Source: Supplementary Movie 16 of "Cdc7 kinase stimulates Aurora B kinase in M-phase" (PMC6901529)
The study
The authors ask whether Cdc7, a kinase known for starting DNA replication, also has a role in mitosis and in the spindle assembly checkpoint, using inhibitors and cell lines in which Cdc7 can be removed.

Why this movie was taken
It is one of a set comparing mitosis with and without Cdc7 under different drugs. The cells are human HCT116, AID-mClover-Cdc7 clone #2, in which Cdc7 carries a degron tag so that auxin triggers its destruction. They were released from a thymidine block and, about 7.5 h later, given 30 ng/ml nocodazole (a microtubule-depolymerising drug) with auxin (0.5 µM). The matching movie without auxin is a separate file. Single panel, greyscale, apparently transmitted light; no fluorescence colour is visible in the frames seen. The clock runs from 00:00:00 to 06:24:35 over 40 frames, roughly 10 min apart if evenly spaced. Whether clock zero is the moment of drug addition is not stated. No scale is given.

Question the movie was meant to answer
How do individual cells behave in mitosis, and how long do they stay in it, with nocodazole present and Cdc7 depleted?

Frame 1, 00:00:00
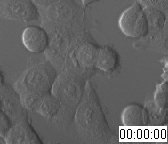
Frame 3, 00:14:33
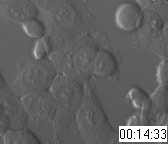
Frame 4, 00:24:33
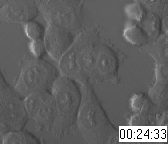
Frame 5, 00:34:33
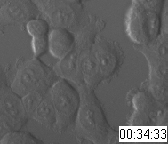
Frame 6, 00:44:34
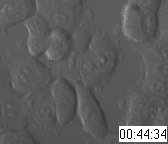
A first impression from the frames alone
Cells appear to divide along the long axis they had before or during rounding, despite nocodazole. Frames: the right spindle-shaped cell of frame 6 gives daughters lying along the same diagonal in frames 9-10. Its neighbour, long from top to bottom, gives an upper and a lower product. The upper-left cell, stretched obliquely in frame 11, has two lobes on a similar diagonal in frames 15-16. The central cell is wide in frame 16 and splits mainly sideways in frame 18. The teardrop and lens cells also give upper and lower lobes along their former long axes. Known: memory of interphase shape usually works through retraction fibres and cortical force generators pulling on astral microtubules, which are sensitive to nocodazole. Inference: retained alignment would imply working astral microtubules and so bear directly on the residual-spindle question. The sample is small, scored by eye, and the polygonal cell is unclear.

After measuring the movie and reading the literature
Movie labelled nocodazole shows ordinary, undrugged-looking division
Seven of seven followed cells split in two within about 10-30 minutes, only loosely along their earlier long axis, as cells do in the no-drug movies; this contradicts the paper's own plot for nocodazole plus auxin, so the clip says little about spindles surviving nocodazole.

The test this claim most needs, imaging astral microtubules, cannot be run on a transmitted-light clip. The angle test could be run, and it gave weak support at best.

When an animal cell rounds up to divide, its spindle often still points along the cell's former long axis, because cortical motors pull on astral microtubules. Nocodazole disrupts these. The first reader saw cells dividing along their old axis in a clip labelled nocodazole plus auxin and inferred surviving astral microtubules.

The divisions are visible. Hand outlines give 7, 42, 44, 15, 30 and 12 degrees for the six named cells, mean 25 (p=0.03). The upper-left cell is 59, not 30, at its first furrow. Adding the polygonal cell (8 degrees) and an unlisted cell (82, partly at the frame edge) gives a mean of 30-34 and p=0.05-0.11. Six cells in drug-free Movie 18 average 36 degrees; no difference was detected, though the sample is small. Larger HeLa work also finds a subset that ignores the interphase axis.

The larger problem is the premise. Seven of seven followed cells go from round to two daughters in 10-30 minutes, and the sheet then flattens. Both new-medium movies also divide quickly and flatten. In the matching nocodazole movie without auxin, rounded cells build up and stay, covering about 25% of the field late on against about 1% here. Two daughter pairs in Movie 16 close up again before flattening, so finished cytokinesis is not shown for them; that is the one feature that might point to disturbed division.

In the source paper, Figure 6e plots nocodazole plus auxin with a median near 310 minutes and nothing below about 50, while drug-free cells lie near 20-40. The text cites Movies 15 and 16 for this. Figure S6b shows HeLa cells with Cdc7 inhibitors rounding and staying round in nocodazole. The seven cells followed in Movie 16 fit the drug-free groups instead. No frames are shared with the five other movies opened, so a swap is not proven and the origin of the clip is unknown.

I conclude, by inference, that these cells most likely had no effective nocodazole, probably through a mislabelled or wrongly uploaded file. An unusual field in a real drug dish remains possible. Cells with intact spindles that loosely follow their old axis are ordinary. A residual spindle with working asters under nocodazole is not excluded but unlikely: in HeLa, 10 ng/ml already slowed astral-dependent movement. Movie 16 should not be used as evidence about division in nocodazole until its file is checked.

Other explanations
1) Nocodazole active, Cdc7 loss overrides the checkpoint and a residual spindle with astral microtubules orients division (first reader's reading): about 5%. For: the file label; two daughter pairs that close up again could be weak cytokinesis. Against: 7 of 7 durations lie below the Noc, Auxin+ points of Fig. 6e; Fig. S6b shows arrest with Cdc7 inhibitors; in PMC7521479, 10 ng/ml, a third of this dose, already slows astral-dependent spindle movement in HeLa. 
2) Drug added after the clip began, or slow to act: about 5%. Against: division continues to about f19 (2 h 54 min), while Movie 15 has rounded, undividing cells from the first frames. 
3) An unrepresentative field in a real drug dish: about 10%. Not excluded by one crop; Fig. 6e has a few Noc, Auxin+ cells at 50-100 min, but none as short as these seven. 
4) For the alignment claim alone: favourable selection and by-eye scoring, about 50%, against a true weak long-axis tendency, about 50%. The first reader's six give p=0.03; all eight give 0.05-0.11.

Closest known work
Nearest opened: PMC12193269 (passages): most HeLa cells follow the interphase long axis, a subset does not, and the prometaphase axis predicts better. Same: loose, mixed alignment. Differs: HeLa, large samples, no Cdc7 depletion or nocodazole label. 
PMC7521479 (opened, passages): HeLa spindles align with the interphase long axis through LGN and astral microtubules; 10 ng/ml nocodazole slows monopolar spindle movement. Differs: imaged spindles, patterned lines. 
PMC5711930 (opened, passages): Aurora B inhibition ends paclitaxel arrest within 2 h, more slowly in the depolymerising agent eribulin; nocodazole-treated HeLa can slip and endoreduplicate without division. Contrasts with the fast two-way division here. 
PMC4910015 (abstract only): edge retraction during rounding correlates with spindle axis. 
PMC6901529 (source, opened). 
Left as new: no biology; only the mismatch between Movie 16 and Fig. 6e.

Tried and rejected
Could not be run: imaging astral microtubules or LGN/NuMA, round micropatterns, larger blinded samples, angles in nocodazole-arrested cells (none divide normally in the Movie 15 frames viewed). The outlines are hand-drawn by one unblinded scorer. 
Came out against a simple swap: no frames shared with Movies 13, 14, 15, 17 or 18. Drift as the cause of the angles: too small. 
Checked after the first draft: the teardrop and upper-left daughter pairs close up again, so 'clean division' was narrowed. 
Left out for lack of a measurable prior axis or clipping: round left cell, bottom-right cell, right-edge cell. Movie 17 daughters could not be assigned reliably.

